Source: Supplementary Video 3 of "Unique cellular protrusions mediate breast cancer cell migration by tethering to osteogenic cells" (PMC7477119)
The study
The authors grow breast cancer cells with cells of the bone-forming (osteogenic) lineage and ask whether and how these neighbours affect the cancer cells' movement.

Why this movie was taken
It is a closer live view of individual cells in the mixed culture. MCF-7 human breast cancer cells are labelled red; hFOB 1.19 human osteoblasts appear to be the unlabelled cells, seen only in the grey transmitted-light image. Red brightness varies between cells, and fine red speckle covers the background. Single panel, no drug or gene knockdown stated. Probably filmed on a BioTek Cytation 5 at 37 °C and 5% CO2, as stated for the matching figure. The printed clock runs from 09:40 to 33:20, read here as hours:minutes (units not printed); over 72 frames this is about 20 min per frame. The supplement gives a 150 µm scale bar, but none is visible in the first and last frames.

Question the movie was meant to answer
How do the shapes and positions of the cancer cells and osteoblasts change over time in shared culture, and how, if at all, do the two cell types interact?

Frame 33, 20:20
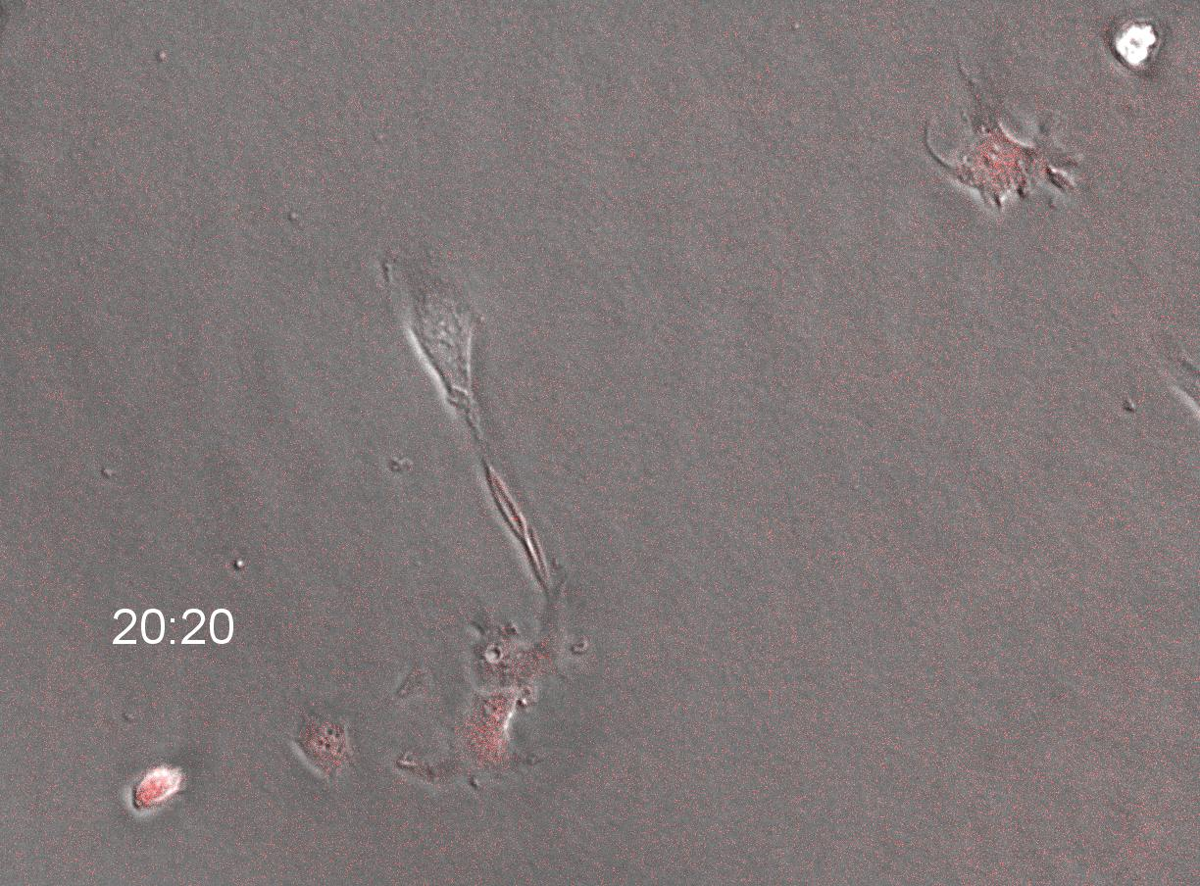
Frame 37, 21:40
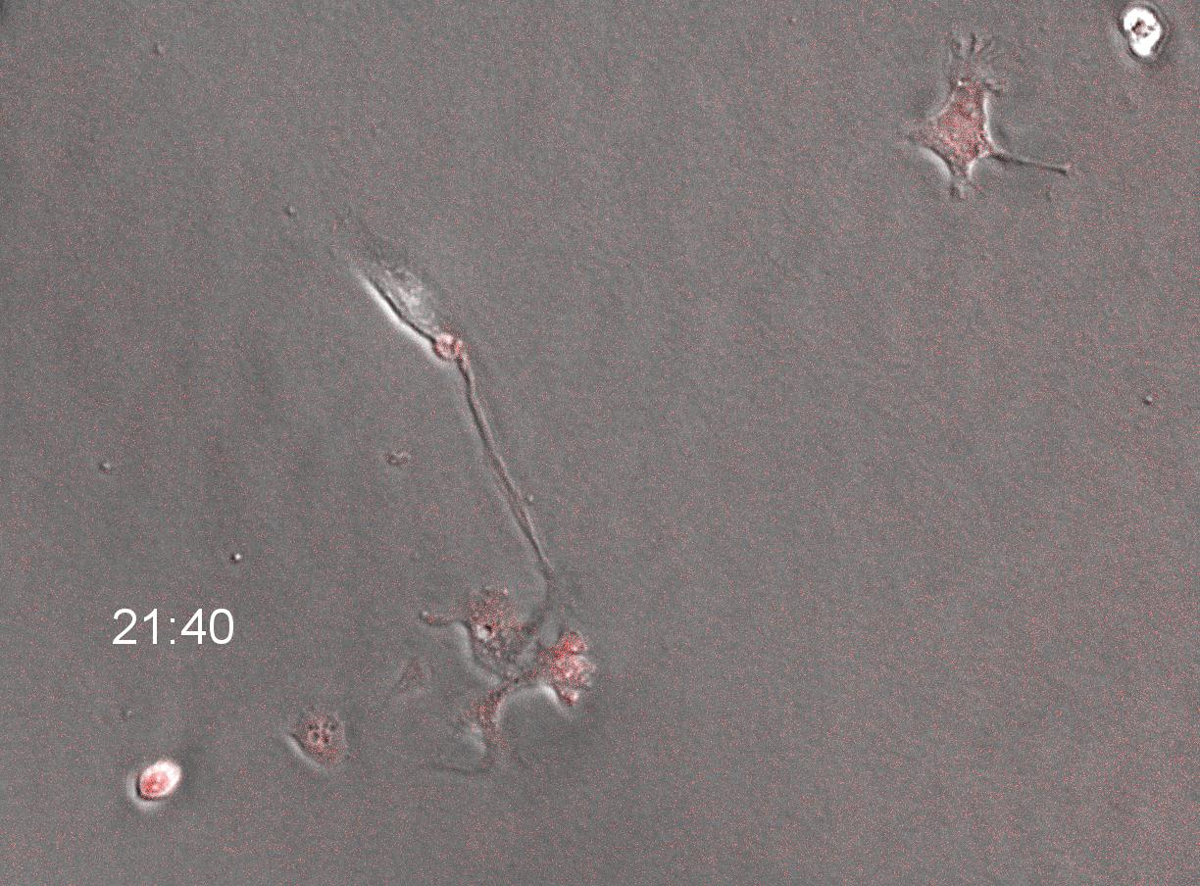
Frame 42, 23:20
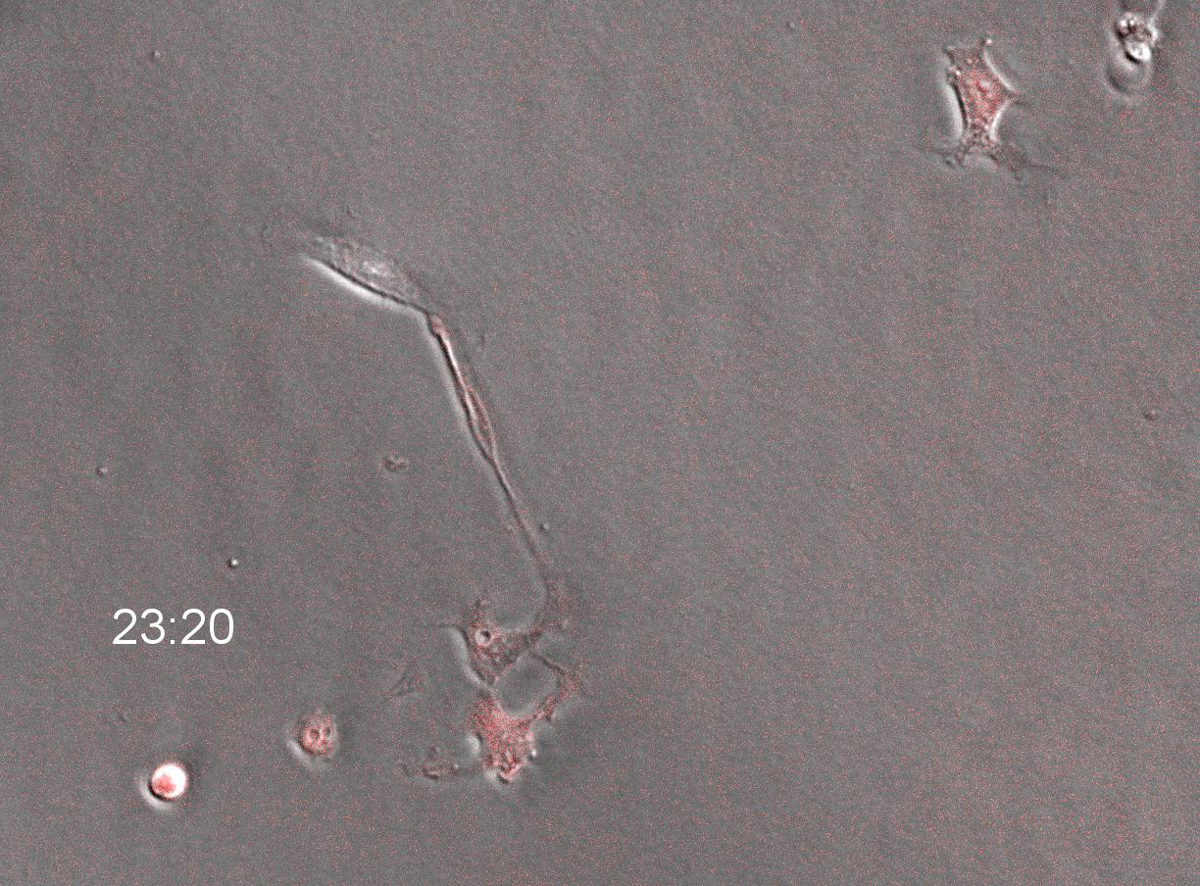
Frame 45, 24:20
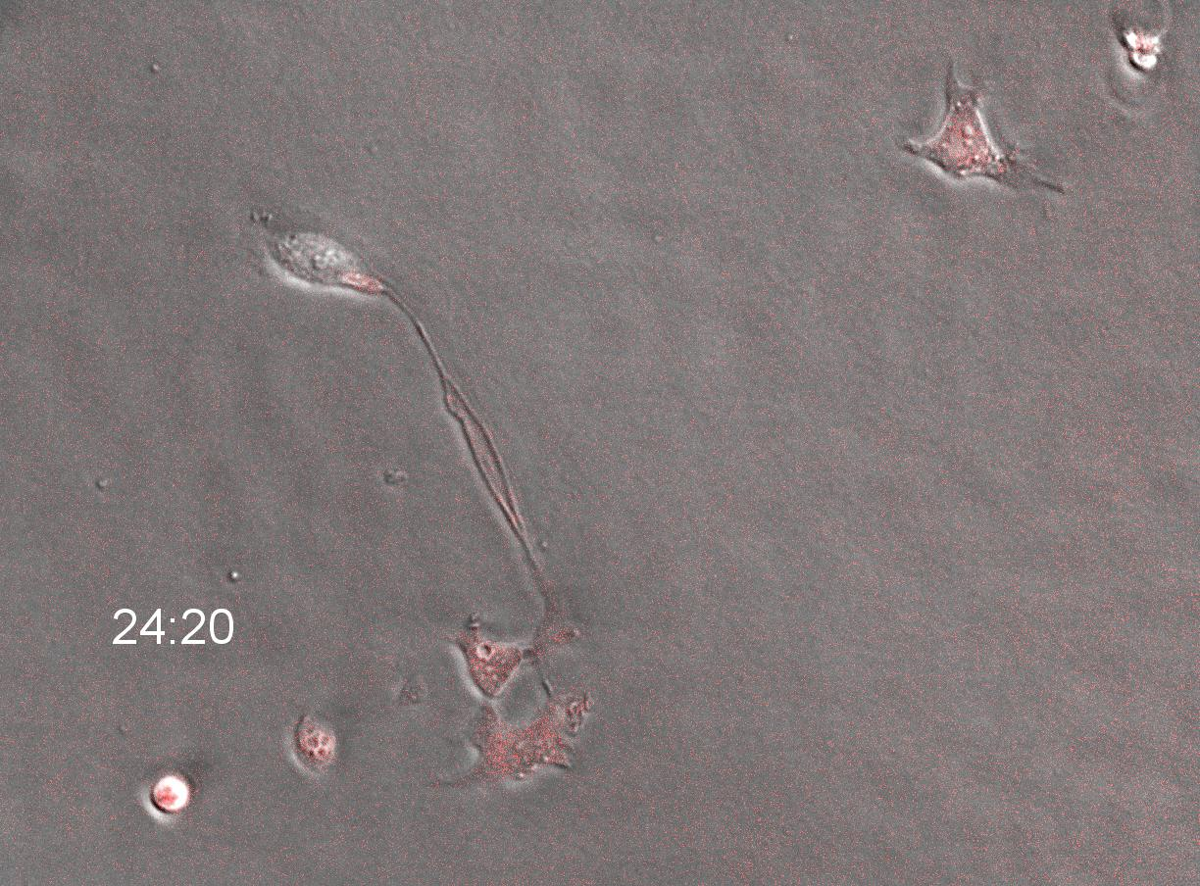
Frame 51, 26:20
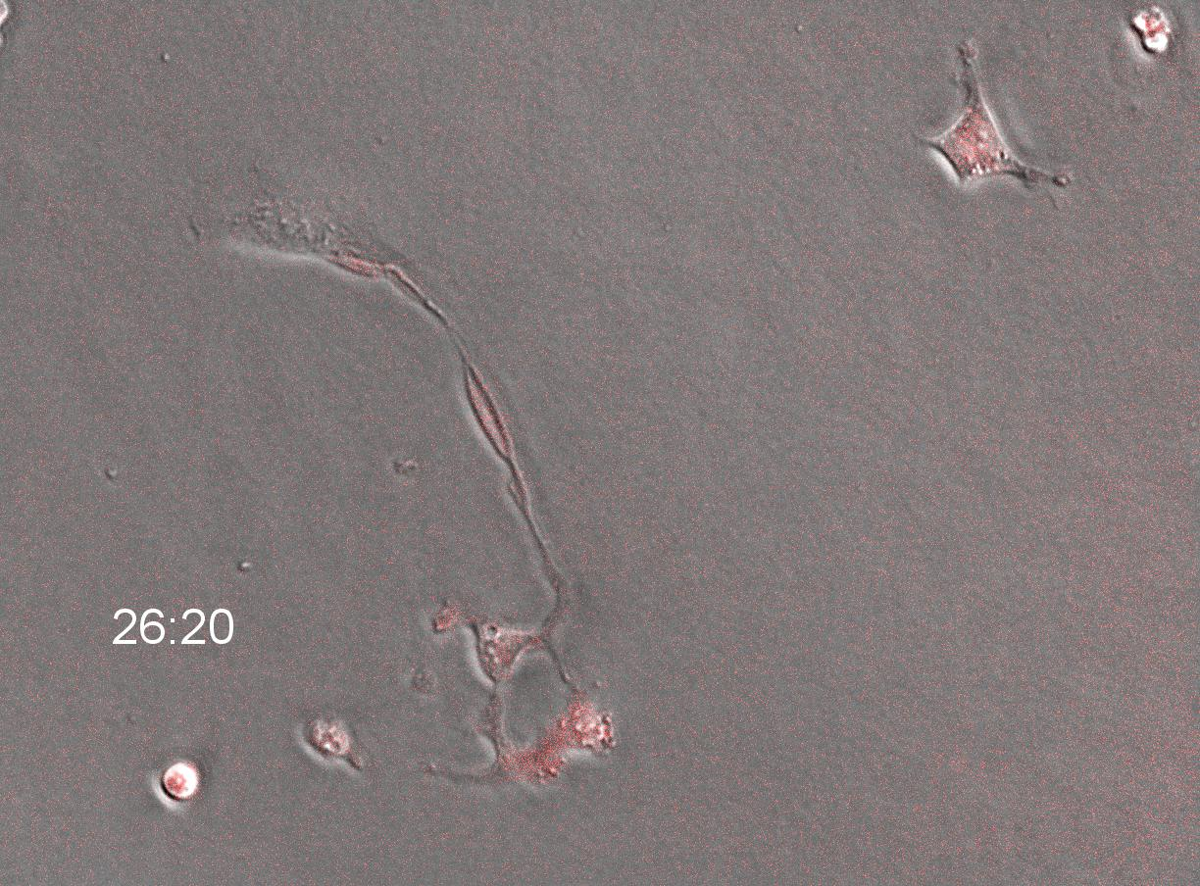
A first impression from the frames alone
Successive labelled bulges travel along a long MCF-7 process to a migrating osteoblast. Seen: a labelled spindle arises near the daughter, climbs the tether and docks as a knob at the osteoblast rear by 21:40. The knob is gone by 22:40. A second bulge then splits into two by 24:00, one part docking by 24:20, and further bulges follow to 27:40. The bulges move on a nearly still strand, spread back at times and stay sharply bounded. Established: cell-made tubes and stretched neurites can carry moving swellings and can pearl under tension. Inference: the osteoblast may be pulling out a cytoplasm-filled process in which pressure, actin waves or motor transport move packets. This differs from a passive tether and from open transfer, because label never visibly fills the osteoblast.

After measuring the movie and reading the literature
Travelling swellings on a cancer cell's stretched arm
On one very long arm that a bone cell pulled out of a breast cancer cell, two of four dye-filled swellings followed clearly moved towards the bone cell farther than even stretching of the arm would carry them; what drives them, and whether any dye enters the bone cell, is untested.

A migrating osteoblast draws a thin arm out of one MCF-7 daughter cell, then lets go. The claim that survives is narrow: on this one arm, 2 of 4 labelled swellings that I could follow moved towards the osteoblast clearly farther than even stretching would carry them.

What speaks against a wider claim comes first. Over frames 32-60 as a whole, forward bias is not significant (p=0.098). Only 7 of 23 steps exceed stretch by more than 30 px, and 6 fall below it. Red within a swelling is not conserved. One swelling stalls for four frames, another barely exceeds stretch, and the last is simply carried as the osteoblast leaves. Windows were set by hand at 20 min sampling, and strand marks that would exclude uneven stretch do not exist. The proposed split, and whether the first knob entered the osteoblast or flowed back, cannot be settled.

What is seen: sharply edged red spindles on a thin strand, with a still stage and no repeated frames. The first runs from 71 to 260 px in three steps while the arm grows from 233 to 274 px, then sits as a knob at the osteoblast rear. A later one runs from 235 to 348 px while the arm shortens from 525 to 457 px. From the Fig 2a bar speeds are roughly 0.7-1.2 µm/min.

Dye entry is undecided. Red in the osteoblast rose slightly at docking and fell again, within the contrast error of the measure, which could not reliably see one diluted knob. On release, most label recoiled with the MCF-7 arm, but a small dot sits on an osteoblast returning in frame 72. The first reader's contrast with open transfer is therefore untested.

Cause is untested too. I favour wave-like widening made by the MCF-7 process itself (about 45%). Neuronal actin waves widen the shaft and move base to tip at 2-3 µm/min; ruffled knobs here, and nodes on a Video 4 process with no osteoblast visible at its end, fit that. No actin was imaged. Pressure-driven pearling is the main rival; movement during shortening counts against it as sole cause.

None of the 5 other movies gave measured travel; only Video 4 shows similar nodes. The source paper describes stretching, release, static spheres on the neck and cofilin bands, and Fig 2a shows these spindles without comment. Nearest known work opened is PMC4805541. What is left as new is the motion itself, in one tether: a modest new case of a known kind.

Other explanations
1) Tension- or pressure-driven pearling with cytoplasm squeezed along the tube, about 25%. For: spindles on a thin strand, stalls, thinning between them in frames 60-63. Against as sole cause: D advanced most while the tether shortened (frames 55-57); spindles look two-edged and flat. No tension data.
2) Passive carriage by stretch or pulling, about 12%. For: all 4 C steps and late D fit it. Against: A and D exceed affine stretch by 63-82 px in 4 steps. Uneven stretch is untested (no marks on the strand).
3) Unrelated thickenings appearing and vanishing between frames, about 15%. For: 20 min gaps, mass changes, p=0.098, identity changes at frames 49-50 and 54-55. Against: neighbour profiles resemble each other beyond shuffle.
4) Transfer into the osteoblast: cannot tell. Label mostly recoils with the MCF-7 arm when contact is lost (frames 64-66, 1 of 1 event), but an osteoblast returning in frame 72 carries a small red-white dot at its edge, possibly a remnant; not followed. The paper reports calcein transfer. This outcome can coexist with 1-3.
5) Imaging artefact (drift, repeated frames): rejected.

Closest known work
Nearest on the process: PMC4805541 (opened, passages): neuronal actin waves, base to tip, 2-3 µm/min, widened shaft, raised volume marker. New here: similar-looking travelling swellings on one MCF-7 process pulled by an osteoblast; no actin was imaged.
PMC5741660 (opened, passages): actin waves also seen with membrane dye, 2-3 µm/min, merging with the growth cone; neurons, no pulling partner.
Nearest on the structure: PMC7477119 (opened): same tether; static spheres, no motion described. What is left as new is the motion of 2 of 4 packets beyond even stretch.
PMC11900186 (abstract only): tension-induced bulges on retraction fibres.
PMC6334941 (abstract only): theory of solid bodies moving along tubular tethers.
PMC7226329 (opened; keyword search for bulge/gondola/dilat/swelling gave no match): review of nanotubes and tumour microtubes.
PMC7601615, PMC8727926 (abstract openings only): nanotubes in breast cancer cells.

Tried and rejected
Drift and duplicated frames: rejected. First kymograph cut at 520 px; frames 60-63 recomputed uncut. Affine-stretch null: exceeded by A, early D and late B; not by C or late D. Shuffled frames: persistence yes, pooled direction no (p=0.098). Osteoblast red: my earlier reading of 'no rise' is withdrawn; the measure drifts with contrast and cannot decide. Videos 1-2 as controls: unresolved. Not run: blind or automatic packet tracking, strand fiducials, correlation of bulge speed with osteoblast displacement, measured travel in Video 4, following the frame-72 dot. Literature searches gave no direct match but cover titles and abstracts only.

